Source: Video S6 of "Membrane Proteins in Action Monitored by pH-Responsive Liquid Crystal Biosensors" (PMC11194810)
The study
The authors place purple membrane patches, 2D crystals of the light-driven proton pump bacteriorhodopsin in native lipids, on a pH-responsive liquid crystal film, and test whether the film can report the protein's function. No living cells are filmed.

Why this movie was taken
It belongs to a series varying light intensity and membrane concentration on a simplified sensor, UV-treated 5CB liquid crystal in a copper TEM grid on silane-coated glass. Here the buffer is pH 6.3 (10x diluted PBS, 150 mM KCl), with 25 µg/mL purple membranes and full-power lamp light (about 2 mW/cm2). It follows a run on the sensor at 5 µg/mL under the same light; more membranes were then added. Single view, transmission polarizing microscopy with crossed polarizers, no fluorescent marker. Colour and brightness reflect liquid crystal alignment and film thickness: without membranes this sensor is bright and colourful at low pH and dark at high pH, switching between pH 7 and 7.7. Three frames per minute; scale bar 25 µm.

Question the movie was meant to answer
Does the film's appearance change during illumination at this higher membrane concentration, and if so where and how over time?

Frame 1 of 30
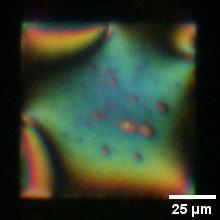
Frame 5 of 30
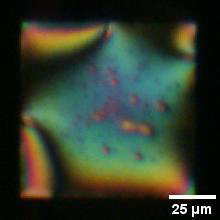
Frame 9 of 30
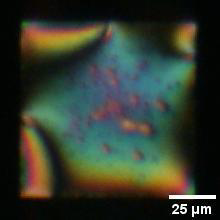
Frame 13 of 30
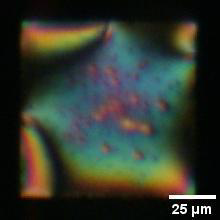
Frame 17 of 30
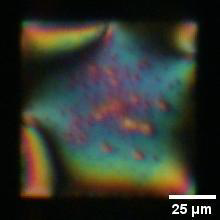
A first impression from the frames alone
Retardation falls in a gap between fixed sites that held no distinct spot at the start. Seen: in frame 1 the area to the right of the faint founding spot is only slightly shifted in tint. From about frame 4 it becomes a diffuse patch, which is strong by frames 7 to 10 and matches or passes the founding spot by about frame 17. The neighbouring spots do not move into it. Established: falling retardation in 5CB means more upright tilt or a thinner film. Inference: the strongest early response is in a space between sites, so it needs new membrane landing there, elastic tilt shared by several nearby sites, or overlapping proton-depleted zones. A pump acting only under each patch does not predict this. The patch starts diffuse and only later resolves into dots, although blur before frame 25 could hide early dots.

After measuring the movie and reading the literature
Fastest-changing film spot may hide faint dots
After more light-driven proton-pump membranes were added, one area of a liquid crystal film changed colour faster than the rest, and although it looked empty at first, faint dots, perhaps membranes, were already in it.

What cannot be done comes first: no label shows whether membrane lay in the gap before it changed, no movie repeats these conditions, and this is one place in one film.

The colour change is real. In about three minutes the gap lost some 94 nm of retardation on an approximate colour scale, against 24-36 nm in four control areas. It was the fastest place in the analysable film, at -10.1 nm per frame against a median of -3.4. It stays fast when places crossing the same colour step are compared: 4 frames against a typical 13. Drift and focus do not explain it. It passed the founding spot by about frame 10, earlier than the first reader said.

The idea that the gap was empty is weakened, not overturned. Brightness, which is sharper than colour here, shows one faint dot at its left side since the earlier movie of the same square. A second, weaker dot near its centre is in each of the first three frames and not at the end of the earlier movie. The fastest point is 1.4 pixels from it. That is modest evidence: the dot passes three of five detection thresholds, and 4-5% of film pixels are as close to some dot by chance.

Across the film, 16 of 34 late bright dots sit on early dark dots, about three times chance, so some visible dots do strengthen in place. But 18 of 34 do not, and of 42 early dot sites only this one responded faster than 8 nm per frame. Early dot strength does not predict speed. Faint clusters strengthening in place, with more membrane settling, is my best explanation at 0.5; arrivals during the movie alone get 0.3. Neither was seen directly.

Joint action of neighbouring sites gets 0.12. Published work shows that director distortions overlap over long range in nematics. Yet film around the brightest pair changed more slowly than average, and summed influence from nine sites did not single out the gap. Anisotropic coupling is untested.

The paper reports moving, merging dots and more of them at this concentration, plots only whole-image intensity and shows the finished patch as dots in Figure 6f. Supplementary Figure S7 shows discrete dots and no such patch. What remains is a local detail of a reported behaviour: an apparently empty fast zone that may hide small clusters.

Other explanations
1. New membrane landing or gathering in the gap during the movie: 0.3. For: 25 µg/mL in the bath; the paper says membranes sink within minutes and merge; most new late dots have no early dot (17 of 27). Against: no arrival seen at this resolution; no tracking of arrivals was possible.
2. Overlapping proton-depleted zones or shared elastic tilt: 0.12. For: smooth 7-9 µm profile; dot load fails to predict rate. Against: isotropic fields from nine sites, ranges 5-20 px, give rho -0.04 to 0.10 and put the gap at only the 28th-74th percentile; the bright pair has no fast halo (-2.6 nm/frame at 8-12 px, slower than the median). Anisotropic or nonlinear coupling untested.
3. Colour-scale artefact: 0.05. Against: fast at matched colour and in raw channels. Not excluded: the colour model is non-unique.
4. Drift, focus or splice: 0.03. Against: checks.

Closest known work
PMC11194810 (opened; nearest): same film, movies and mobile, merging patches; differs in having no local kinetics. PMC5698452 (opened, passages only): overlapping director deformations give long-range interaction between particles in a nematic; differs: colloidal particles, no pH or pumps. It makes the elastic rival physically plausible but does not test it. PMC8877457 (opened, passages only): UV-treated 5CB carboxylic acid senses urease and glucose oxidase by whole-film tilt, planar to upright as pH rises; differs: no purple membrane or between-site patch in the passages read. Left as new: the local rate at one locus and the faint dots beneath it. Searches in checks found nothing closer.

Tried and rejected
Unphysical first colour fit and an out-of-memory run, replaced by a bounded fit. First-order orange sites give unreliable absolute values. Predictors of rate, all |rho| at most 0.11: early dot load, S5 dot load, starting retardation (rho 0.11, p = 0.04), distance to the pair, S5 rate. Summed fields. Late dots against S5-end dots: 12%, within chance. One script crashed and was rerun. My earlier statement that three late gap dots sit on early dots is withdrawn as too strong: (114,106) matches at 1.4 px, (106,108) is 3.2 px away, and the founder at (99,114) is a known site, not gap evidence.

